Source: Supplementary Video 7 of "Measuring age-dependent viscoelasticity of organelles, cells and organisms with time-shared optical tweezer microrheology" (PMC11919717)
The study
The authors use optical tweezers to push and track micrometre-sized probes inside protein condensates, cells and worms, and so measure how stiff and viscous the surroundings are. In zebrafish, 1 µm microspheres are injected into one-cell embryos; cells are dissociated at 4 h post-fertilization and settled on a concanavalin A-coated dish.

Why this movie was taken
To measure the inside of the nucleus, a microsphere is pushed through the nuclear envelope with a constant optical force (about 100-150 pN). This movie follows one isolated progenitor cell after such an insertion, as a check on the procedure. Single panel, greyscale transmitted light (apparently bright-field); no fluorescent marker is shown. Genotype and any drug treatment are not stated for this cell. The caption does not say which spot in the image is the inserted microsphere. The printed clock runs from 00:00 to 37:10, read as min:s; with 224 frames this is about 10 s per frame. Scale bar 10 µm.

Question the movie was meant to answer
How do the cell and its nucleus behave after a microsphere has been inserted into the nucleus?

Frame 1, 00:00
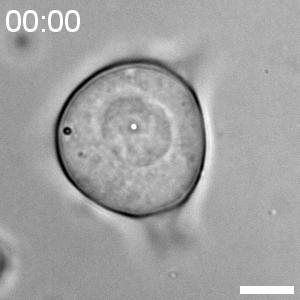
This is a zebrafish blastula progenitor, taken from the embryo at about 4 h and now without neighbours, held only by the concanavalin A-coated dish. Its actomyosin cortex pulls the membrane taut around a cytoplasm full of organelles but probably poor in yolk, because fish eggs gather their cytoplasm into a yolk-free blastodisc (PMC10284390). Its nucleus is bounded by a double membrane backed by a lamina and filled with chromatin. At this age, embryonic cells are known to be still dividing, with cycles lengthening after the mid-blastula transition, so the nucleus must keep its envelope sealed in interphase and dismantle it at mitosis. Forcing a bead through that envelope could let nuclear and cytoplasmic contents mix, damage chromatin, or stall the cycle; the movie tests whether the cell tolerates it.

The cell is now in interphase and looks intact. It is about 27 µm wide with a smooth, continuous edge; blurred extensions at its upper shoulder and lower margin probably grip the dish at another depth. Its nucleus, about 13 µm across, keeps a distinct border against the granular cytoplasm, with no visible collapse or gross rupture, though a small hole would not be resolved. The bright, roughly 1 µm spot within the nuclear outline is probably the inserted microsphere. The dark-ringed body beneath the cortex may be a second bead at another depth, or a lipid or yolk granule.

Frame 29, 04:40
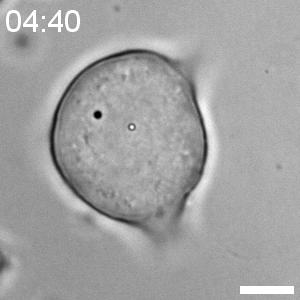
The cell is probably entering mitosis and has dismantled its nuclear envelope. The nuclear border first becomes irregular and indented, with a clear notch by 03:10, then fades by 03:50 and is gone by 04:10, leaving granular cytoplasm throughout. In other animal cells, CDK1 phosphorylates lamins and nuclear pore proteins while dynein on centrosomal microtubules tugs and folds the envelope; that would explain indentation followed by rapid loss. A companion progenitor without a visible bead shows the same notching and collapse before it divides. Rupture by the bead remains possible, and a focal shift may add to the loss of contrast, but the orderly sequence and intact cell edge favour mitosis. The earlier "interphase" label should therefore probably read late G2 or prophase.

The presumed inserted bead stays near the cell centre. The cortical body, whose contrast reverses with depth as a bead's would, is probably a second microsphere. It jumps about 6 µm inward in a single 10 s step between 03:50 and 04:00, just as the last nuclear outline disappears. That is much farther than its earlier steps, so microtubule motors or a burst of cytoplasmic flow probably carried it. The lower cell margin also bulges outward, so cortical tension is probably uneven.

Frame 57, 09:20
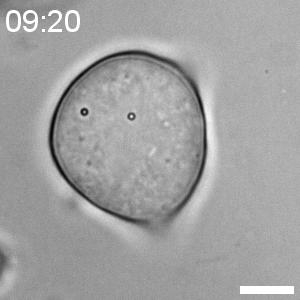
The cell is probably in prometaphase or metaphase. No nuclear border returns in the nearly five minutes after breakdown, and no cleavage furrow has formed. The centre stays finer-grained than the periphery, most clearly around 07:00-07:50, as expected if an assembling spindle excludes larger organelles. Neither spindle nor chromosomes can be identified directly, and the short bright rod seen from 08:30 is too small for a whole metaphase plate.

The cortex pulls the right flank smooth by 05:30, erasing the indentation beside the bulge, and the blurred extension at the upper shoulder is withdrawn by about 07:20. In other animal cells, mitotic RhoA and myosin II raise cortical tension this way while contacts with the dish shrink, but the lower tip still protrudes intermittently, so rounding is incomplete.

The two round bodies show the same contrast reversals, supporting two microspheres moving through different depths. The central one travels about 5 µm toward the upper shoulder by 08:10-08:20 and then returns more than halfway, while the other moves back toward the cortex, so their gap opens from about 7 to 12 µm and closes to about 9. Without an envelope, the inserted bead is no longer confined to a nucleus; spindle forces or cytoplasmic flow probably move it.

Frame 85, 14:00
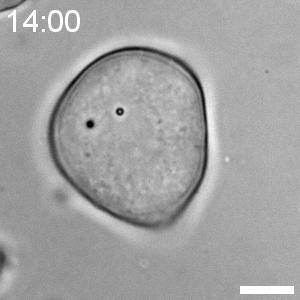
The cell is probably still in mitosis: about ten minutes after envelope loss, no nuclear border has re-formed and no cleavage furrow has begun. A companion progenitor without a visible bead takes about nine to ten minutes from envelope loss to furrow, so this does not yet show an arrest. A delay from the spindle checkpoint, or a nucleus that ruptured rather than divided, remains possible. The short bright rod changes orientation and is no longer evident at the end, so it was more likely an organelle or granule than chromosomes.

The two presumed microspheres draw together in steps rather than steadily: from about 9 to 7 µm apart within 10 s, back to nearly 9 µm at 12:10, then to about 6 µm by 13:20. The outer one stays dark from 11:40 while the central one brightens at 12:10-12:30 and then darkens, so they change depth independently and focus drift alone cannot explain it. Spindle movement or cytoplasmic flow could carry them, though passive drift contributes too.

The cortex flattens the right flank and sharpens its upper shoulder, while the blunt lower tip persists. Cortical tension or adhesion therefore remains uneven, but the unbroken edge shows no sign of lysis.

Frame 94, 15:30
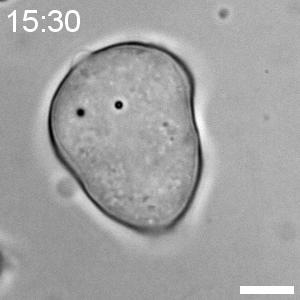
The cell is probably leaving metaphase and starting cytokinesis, about eleven minutes after envelope loss. It lengthens from roughly 33 to 35 µm, and its right flank, nearly straight at 14:40, becomes clearly indented by 15:20 as the opposite lower-left flank turns slightly concave. Paired inward bending across a lengthening cell fits an early, uneven furrow. In other animal cells, anaphase spindle microtubules direct Ect2 to activate RhoA at the equator, where actin and myosin II form a contractile ring. This weakens the earlier alternatives of arrest or simple nuclear rupture, although chromosome separation cannot be seen and an uneven cortical contraction could still mimic a furrow.

A thin, pale bulge at the upper-left shoulder at 15:30 is probably a membrane bleb, as dividing cells often form when cortical pressure rises. Both presumed microspheres move toward that side and spread to about 7 µm apart, perhaps with cytoplasmic flow; if this furrow completes, the upper daughter would inherit both.

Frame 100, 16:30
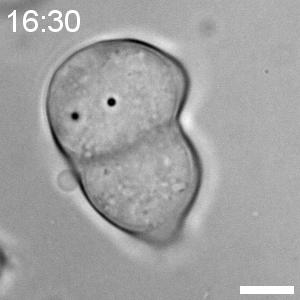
The cell is now clearly in cytokinesis, which settles the earlier doubt about a stray cortical contraction. A shadowed band appears near the left flank at 15:50, crosses the cell by 16:20 and meets the deepening right notch at 16:30. It is probably the furrow folding the upper or lower surface inward, so the actomyosin ring tightens around the equator, more sharply on the right. The neck is still about 21 µm wide, so the daughters remain connected.

Contraction probably raises cytoplasmic pressure, and both poles yield. The upper-left bleb swells at 15:40 and spreads along the shoulder. Granular cytoplasm then fills it, and it merges into a smooth contour by 16:30, probably as new cortex assembles beneath its membrane. A clear, granule-poor protrusion grows from the lower tip after 16:00. In other cells, such polar blebs vent pressure and stabilise the furrow.

Both presumed microspheres stay in the larger upper half, about 7 µm apart, and do not block the furrow. No daughter nuclei are visible yet.

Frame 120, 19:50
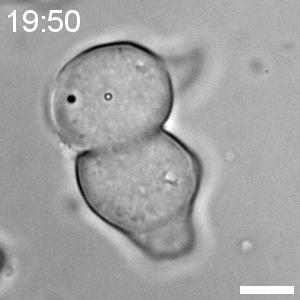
The cell has split into two daughter compartments, so the inserted bead has not prevented cytokinesis. The cleavage boundary darkens and sharpens from 17:00, and by 18:10 notches on both flanks join along a continuous line. It then blurs while the daughters keep a contact about 16 µm wide, probably because the new membranes lie tilted or pressed together. A midbody bridge could still connect them; abscission cannot be judged here.

Each daughter's cortex remains restless. The lower tip rounds up by 19:00, then balloons out by 19:50 with a curved line at its base and some granules inside. This is probably a bleb expanding past a detached cortex, which remains as that line. The upper daughter shows a thin second margin on its left by 18:00. From about 19:00 it also extends a blurred, fin-like protrusion to the same shoulder site where the mother cell had a blurred extension before mitosis, so it is probably re-gripping the dish there as it leaves mitosis.

The upper daughter has inherited both presumed microspheres, as anticipated. Their gap widens from 7 to about 9 µm between 17:20 and 18:40, as the outer one lags toward the cortex, then closes to about 7 µm. The central one changes contrast alone, so it has probably shifted in depth. Neither daughter shows a nuclear border yet, so whether the bead is enclosed in a new nucleus remains open.

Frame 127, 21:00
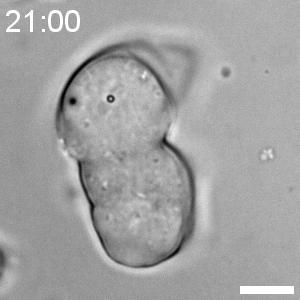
Both daughters are blebbing vigorously while still joined, probably because cytoplasmic pressure keeps peeling membrane from weak patches of cortex. In the lower daughter, the old bleb broadens, then a clear new one bursts out beside it by 20:40. Granular cytoplasm fills the new bleb within about 10 s, and by 21:00 the daughter is a smooth, longer lobe with only a shallow notch at the bleb's former base. The old cortex has probably given way while fresh actomyosin forms under the membrane.

In the upper daughter, a bleb rises at the top around 20:20 and spreads along the margin toward the fin-like protrusion by 21:00. This resembles the "circus movements" described in dissociated fish and amphibian blastomeres.

The neck stays about 16 µm wide and its dividing line fades, so my earlier statement that the cell had split was too firm: tilted membranes or a partly regressing furrow both fit. The two presumed beads stay about 7 µm apart, with no nuclear border visible.

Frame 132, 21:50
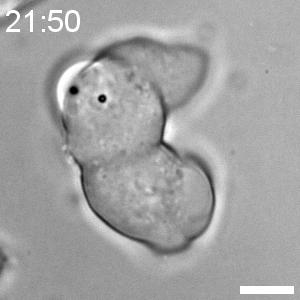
Both daughters are now in near-continuous blebbing, with cytoplasmic pressure probably reopening weak cortex faster than actomyosin can heal it. In the upper daughter, the bleb swells by 21:10-21:20 into a broad lobe projecting about 8 µm. The old cortex persists as a line at its base, with granules collected behind it, so the detached actin layer probably still sieves larger organelles. A secondary bleb bursts from the lobe at 21:30 and is absorbed into it. At 21:50 a bright crescent on the opposite shoulder probably marks another membrane detachment.

In the lower daughter, a bleb opens at the tip by 21:30 and a second on the flank at 21:40. Within 10 s the latter expands into a clear lobe about 15 µm long, continuing the circus-like behaviour.

The neck holds at about 15-16 µm, and its dividing band becomes clearer, making furrow regression less likely. The presumed beads close to about 5.5 µm, perhaps as cytoplasm shifts into the blebs. Still no nuclear border is clear.

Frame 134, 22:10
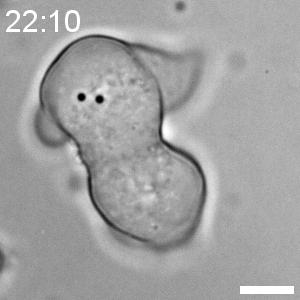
The upper daughter is probably shifting pressurised cytoplasm from one weak patch of cortex to another. The crescent on its shoulder was indeed an opening bleb: by 22:00 it has become a smooth, granule-poor dome, while the fin-like lobe opposite narrows and its upper edge sags inward. By 22:10 the dome has broadened and merged with the cell body, and a rounded bleb about 5 µm across has emerged below it, next to the neck. This suggests that new cortex is strengthening the dome while rupture spreads along the flank, as in circus movements.

The lower daughter absorbs its flank bleb into a narrower, smoother contour, though thin membrane still bulges at the tip.

The presumed beads close from 5.5 to 3.3 µm, mostly because the outer one moves about 2 µm inward. It is not swept into the dome, so local flow or a cytoplasmic meshwork probably holds it back.

The neck stays about 15 µm wide, but its dividing band fades again, so I was wrong to count its clarity against furrow regression. No nuclear border is clear.

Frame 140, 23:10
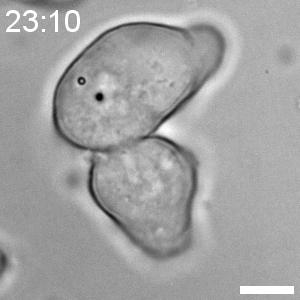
The upper daughter is now making a true circus movement, with cortical detachment travelling around its margin faster than new actomyosin can seal it. The bleb beside the neck enlarges by 22:20, and by 22:30 a granule-free dome about 15 µm long bursts from the shoulder above it, sharply separated from the cytoplasm by the old cortex. Granules then enter as that barrier gives way. The bulge runs over the top by 22:50 and reaches the opposite tip by 23:10, absorbing the fin-like lobe.

The outer presumed bead moves toward the opening blebs, about 7 µm from its partner, then follows the bulge's direction and closes to about 4.5 µm. Local flow therefore does move it, contrary to my earlier view that it was held back; the central bead shifts less. A pale patch beside it could be a reforming nucleus, but has no clear border.

The lower daughter absorbs a flank bleb and tapers at its tip. The neck narrows from about 15 to 10-11 µm and a dark boundary sharpens across it, so the furrow is probably still ingressing rather than regressing.

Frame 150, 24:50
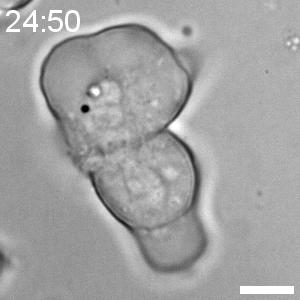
Both daughters are probably rebuilding nuclei. In the upper one, the pale patch I could not outline at 23:10 gains a rounded border from 23:30 and becomes distinctly lobed by 24:20-24:50. The lower daughter forms its own pale, granule-poor body, about 6 µm across and well set off from the cytoplasm from 23:50, with a smaller bright round body beside it toward the neck. Early fish embryos can enclose chromosomes in separate vesicles (karyomeres) that later fuse, which might explain the upper lobes. The presumed beads pivot about each other, roughly 4 µm apart: the formerly outer one now abuts the nuclear border, while the central one, probably the inserted bead, lies just outside. Neither is clearly enclosed.

Cortical rupture continues. The upper daughter's lobe fills with cytoplasm and retracts by 24:00 as new blebs open around its top; pressure vents through the lower daughter's tip as a granule-free bleb by 24:50.

The neck reopens from 10-11 to about 16-17 µm. Its boundary disappears around 24:20, then partly returns, so my claim of continued ingression was premature; partial regression or re-pressed, tilted membranes both fit.

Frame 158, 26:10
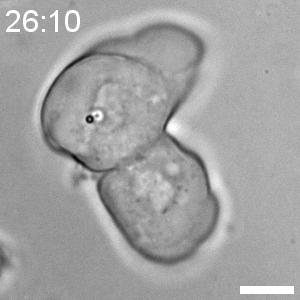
Both daughters are rounding up against each other, which makes furrow regression less likely. A continuous boundary sharpens across the neck by 25:20. It fades again in places, but by 26:10 a cleft on the left separates two curved cortices and the contact is about 14 µm wide. Abscission still cannot be judged.

Cortical rupture and repair continue. The lower daughter loses the old cortex line beneath its tip bleb between 25:00 and 25:20, granules enter, and it broadens into a smooth lobe with a small flank bulge. The upper daughter opens successive blebs across its top; the last is a granule-poor lobe at 26:10, held off by an intact-looking old cortex.

The upper daughter's pale area keeps a scalloped border and no longer looks transient, supporting nuclear reassembly, perhaps with karyomeres still fusing. The presumed beads overlap around 25:40, at different depths, then lie about 1.6 µm apart at that border. The overlap makes their identities uncertain. They are probably cytoplasmic, pressed against the nucleus, though enclosure by depth cannot be excluded.

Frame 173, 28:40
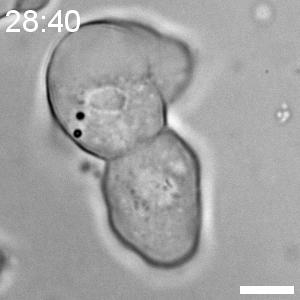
The upper daughter has rebuilt a nucleus, and it has probably left both presumed beads outside. The pale area gains a continuous border by 28:20, still angular and lobed, then becomes a simpler oval about 7 by 5 µm by 28:40, as expected if karyomeres are merging, though a focal change may contribute. The bright bead appears within the nuclear outline at 26:20-26:50 while the dark one lies outside. By 27:10 both are clear of it and they end about 3 µm apart between nucleus and cortex. The bright one was therefore probably above or below the nucleus, or in a fold of it, rather than enclosed; one bead must move 4-6 µm in that last step, so which is which is again uncertain. In other animal cells, BAF cross-bridges neighbouring chromosomes into one mass on which membrane assembles (PMC11835388), which would keep out a bead freed at mitosis.

Circus-like blebbing continues in this daughter: a granule-free lobe bursts from its left by 26:30, and bulges then recur over the top, reaching the opposite shoulder by 28:40. Granules stay crowded toward the neck, so the clear cap probably refills faster with fluid than with organelles.

The lower daughter is calmer, absorbing its flank bulge. Its nucleus stays visible as a compact pale body about 6 µm across, with granules gathered at its edge. The dividing boundary persists across a neck of about 12 µm.

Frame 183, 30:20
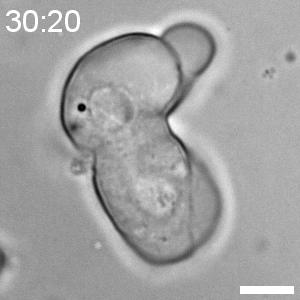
The upper daughter's nucleus is probably swelling and rounding as it imports protein and adds membrane, as re-formed nuclei are known to do. Its border stays continuous while its outline grows from about 7 by 5 to 8 by 7 µm, though a focal shift may contribute. Both presumed beads remain outside. One stays close to the envelope; the other is drawn to the base of a bleb at 29:30, then blurs as it changes depth.

Cortical detachment makes another circuit of this daughter: membrane lifts off the left flank at 29:10, swells into a clear lobe by 29:30, and the bulge passes over the top by 29:50 to the opposite shoulder by 30:20. Granules stay behind near the nucleus.

The neck holds its boundary until about 30:00, then widens to about 15 µm and loses the line as granular cytoplasm appears continuous across it. The lower daughter, calm until then apart from a brief tip bleb at 29:10 and a small flank bleb at 29:40, opens a flank bleb about 15 µm long. Pressure may be passing through an unsealed or regressing furrow, so my case at 26:10 against regression is weaker, although tilted membranes remain possible.

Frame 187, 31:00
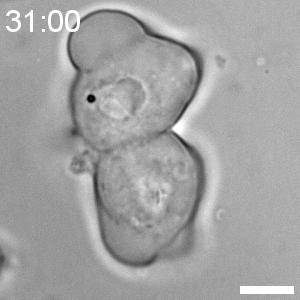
The upper daughter's cortical detachment has reversed: the last circuit ran left to right, but this one starts at the right shoulder. The bleb there balloons to about 15 µm across by 30:30, with granules held behind the old cortex. That barrier fades by 30:50 as cytoplasm enters, and by 31:00 a clear lobe bursts from the opposite shoulder. Newly healed cortex on one side probably leaves the other side weakest. The lower daughter behaves similarly, absorbing its flank bleb by 30:40 and then lifting a clear one at its tip.

A continuous boundary returns across the neck by 30:40, too quickly for new membrane to have been built, so its loss at 30:20 more likely reflected tilted membranes than regression. A small bridge remains possible.

The upper nucleus shows a persistent straight internal line and two unequal lobes, probably incompletely merged karyomeres or an envelope fold; my "rounding" was premature. One presumed bead moves with the nucleus, just outside it, while the other stays blurred at the cortex, widening their separation from about 4 to 7 µm.

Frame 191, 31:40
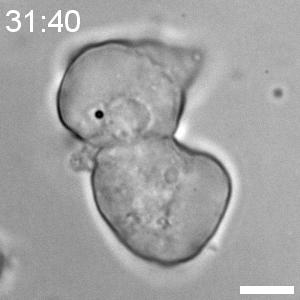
Both daughters are sweeping cortical detachment around their margins in the same rotational sense. In the upper one, the clear lobe runs from the left shoulder down the flank between 31:10 and 31:30, reaching the neck by 31:40. The opposite shoulder collapses into a thin, fin-like fold. This fold again points to the shoulder site where blurred extensions appeared before and after division, so the membrane is probably anchored to the dish there and left stretched as cytoplasm drains away. In the lower daughter, the tip bleb shifts across the pole, then a clear lobe bursts from the right flank by 31:30. Its old cortex fades within about 10 s as cytoplasm enters.

This redistribution shortens the upper daughter and carries its nucleus about 3 µm toward the neck. The sharply visible bead moves with it but stays just outside the envelope, so flow or shared cytoskeleton probably carries both. The nuclear internal line fades by 31:40, fitting lobe fusion or rotation out of focus. The other presumed bead cannot be identified confidently: the blurred spot I followed held its place over the dish while the margin drew past it, so it now looks outside the cell.

The neck stays about 14 µm wide, its boundary patchy by 31:40, leaving abscission unresolved.

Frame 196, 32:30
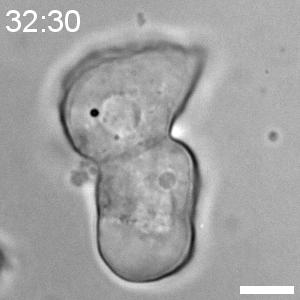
The lower daughter is shifting pressurised cytoplasm from its flank lobe to its tip. As the lobe shrinks, membrane at the tip wrinkles by 32:00. Within 10 s a granule-free bleb about 14 µm wide and 8 µm long bursts there, then broadens until its neck nearly disappears by 32:30. Granules still stop at a sharp front, so the old cortex probably remains as a sieve. This tip bleb reverses the earlier tip-to-flank movement, so the shared rotation I described at 31:40 was short-lived.

The upper daughter's left lobe retracts as cytoplasm refills its fin-like fold; slack or freshly lifted membrane lines the top by 32:30. Its nucleus keeps a roughly 7 µm border through these changes, with the sharp bead still just outside. A small dark spot on the nucleus's neck side is clearly narrower and fainter than the bead, so it is probably a granule; the other bead remains unseen.

The lower daughter's pale nuclear body persists and is pushed about 4 µm toward the tip as cytoplasm moves, its edge softening at times. The round body that has accompanied it now appears as a ring about 3 µm across, probably because it has shifted in depth. The neck stays about 14-15 µm wide with a diagonal boundary.

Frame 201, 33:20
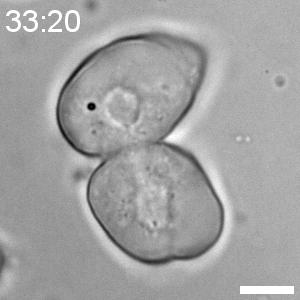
The lower daughter keeps its rebuilt nucleus while its cytoplasm is reshaped. The pale body followed since about 23:50 is now an area about 7-8 µm long edged by small granules, narrowing to about 5.5 µm as cytoplasm shifts. It stays brighter than the cytoplasm around it through every bleb, so an organelle-poor zone opened by flow is unlikely, although its edge is soft here. The ringed body stays beside it, toward the neck, until 33:10.

Cortical detachment travels in opposite directions in the two daughters, suggesting that each controls its own cortex. The upper one bursts a granule-free bleb from its left shoulder by 32:40, which spreads over the top and smooths the wrinkled, fin-like margin by 33:20. The lower one fills its tip bleb, then opens a clear lobe on its right flank by 33:10, with the old cortex persisting at its base.

The neck narrows from about 14 to 11 µm as the daughters round against each other, though abscission still cannot be judged. The upper nucleus sharpens into a compact 6 by 7 µm body, while the gap between bead and nucleus widens from about 1 to 2.5 µm, supporting a cytoplasmic bead.

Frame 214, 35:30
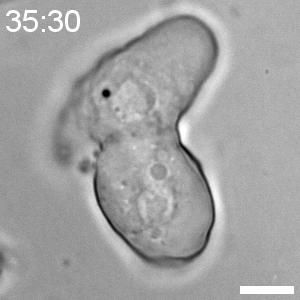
The lower daughter's nucleus now shows its border most clearly, confirming that both daughters rebuilt one. The pale body it has carried since about 23:50 is edged by a continuous oval line by 34:00, then appears rounder and about 6 µm across by 35:30, though rotation or focus may contribute. The ringed body, about 3 µm across, returns to focus toward the neck from 34:20. It has accompanied this nucleus since its assembly and could be a yolk or lipid granule, a vacuole, or a micronucleus left out of the main one.

Cortical detachment continues in both cells. The lower daughter absorbs a tip bleb by 34:10, then bursts a clear flank lobe with a secondary bleb by 34:50, and withdraws it by 35:30. The upper daughter lifts a thin skirt of membrane outside its old left margin; as this wrinkles, a broad granule-poor lobe extends at the opposite pole, probably because cytoplasm is squeezed there. A blurred dark disc emerges at the skirt's outer edge from 33:40, close to where the second presumed bead was last followed, and could be that bead far out of focus.

The sharp bead approaches the upper nucleus again but stays outside its visible border, so the wider gap at 33:20 was temporary. The neck widens from about 12 to 14-15 µm and its boundary becomes patchy, leaving abscission unresolved.

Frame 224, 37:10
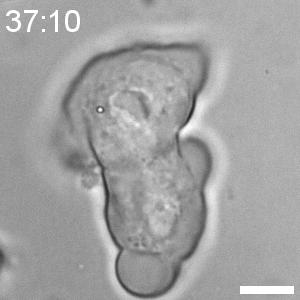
Both daughters remain viable and strongly contractile as the movie ends. In the lower one, membrane lifts at the tip by 35:50 and balloons into a granule-free bleb within 10 s, stopped at the old cortex. That barrier breaks up by 36:20-36:40 and granules enter. Rupture then moves to the right flank, with one bleb near the tip and another beside the neck by 36:50, before a clear tip bleb re-forms at 37:10. Healing at one site probably redirects pressure to the next. In the upper daughter the lobe shortens by about 5 µm as lifted membrane spreads over its top.

The upper nucleus keeps a creased border. The bead changes depth after 36:40 but stays about 2 µm outside it. The lower nucleus blurs, then reappears as an oval, probably through deformation or rotation; the ringed body fades after 36:30, so its identity stays open.

The neck is still about 15 µm wide, so abscission remains unproven. Overall, bead insertion did not prevent apparent mitosis, furrowing or nuclear rebuilding, but the bead was probably excluded from the new nucleus. A companion dividing progenitor without a visible bead also lifts membrane after division, yet its daughters stay round and change shape far less. Insertion, illumination, adhesion or cell-to-cell variation could explain the stronger blebbing here; one cell of each kind cannot decide.

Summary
A blastomere divides by dismantling its nucleus, separating its chromosomes on a spindle, pinching its actomyosin cortex at the equator and rebuilding an envelope around each chromosome set. This cell starts with a bordered nucleus and a smooth edge (00:00). The border indents and vanishes by 04:10, most likely at mitotic entry, although spindle and chromosomes are never resolved; at the same moment a second, cortical microsphere jumps about 6 µm inward. About eleven minutes later the flanks bend inward (15:20), and a furrow crosses the cell by 16:30. Two daughter compartments form, and the upper one receives both presumed microspheres. From about 20:00 both daughters bleb almost continuously: membrane lifts off the cortex, fluid enters first, and granules follow once the old cortex gives way. Nuclei emerge in both daughters from about 23:30-23:50, the upper one lobed. The upper border is continuous by 28:20; the lower nucleus persists as a pale body and shows its border most clearly at 34:00-35:30. At 37:10 both daughters remain active, joined across a neck about 15 µm wide, so abscission is unproven.

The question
The movie answers this partly. The cell survives for 37 minutes without visible lysis; its nucleus keeps a border initially (00:00), disappears by 04:10 and is rebuilt in both daughters (24:50, 28:40, 35:30). Furrowing at 15:20-16:30 makes mitosis a better explanation for envelope loss than bead-induced rupture. The paper's companion movie of a dividing progenitor, with no bead visible, follows the same order: its nucleus notches and collapses, a furrow comes nine to ten minutes later against eleven here, and pale nuclei return about six to eight minutes after the furrow, as here. The bead therefore did not block division or delay it by more than a minute or two, but it probably ended up in the cytoplasm, outside the new nucleus (31:00, 37:10). The bead's identity is inferred, since two similar spots crossed paths around 25:40 and again at 27:00-27:10. Small envelope leaks, DNA damage and completed abscission cannot be judged here, and each condition is represented by one cell.

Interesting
First, the re-forming nucleus seems to exclude the bead. One bead overlies the nuclear outline at 26:20-26:50 but lies outside by 27:10. Nuclear measurements might then be valid only until the next mitosis. I am moderately sure; confocal stacks of labelled chromatin, envelope and fluorescent beads through division would test it.

Second, both daughters make circus-like blebs that reverse direction and sometimes travel oppositely (23:10, 31:00, 33:20). The companion's daughters lift only thin membrane rims and stay round; before division the two cells are about equally restless, but afterwards shape and texture change over about two to four times more area here per 10 s. That pressure moves to whichever cortex is weakest, independently in each daughter, is a guess. In dissociated zebrafish progenitors, myosin II contractility enlarges blebs (PMC4328143), so stress from insertion, light or adhesion could act through it. The upper shoulder repeatedly stretches to one fixed place, probably a dish contact lost in mitosis and regained afterwards. LifeAct and membrane imaging, mild myosin II inhibition, and several injected, uninjected and unilluminated cells would help.

Third, the upper nucleus is lobed, with an internal line at 31:00 and a crease at 37:10, and a round body about 3 µm across accompanies the lower nucleus. The companion's nuclei become round and smooth within minutes. Unmerged karyomeres, a micronucleus, envelope folding under blebbing forces, or damage from insertion are possible; the round body may simply be a granule. The lobing is fairly clear, its cause is not. Lamin B and histone reporters in injected and control cells would distinguish these.

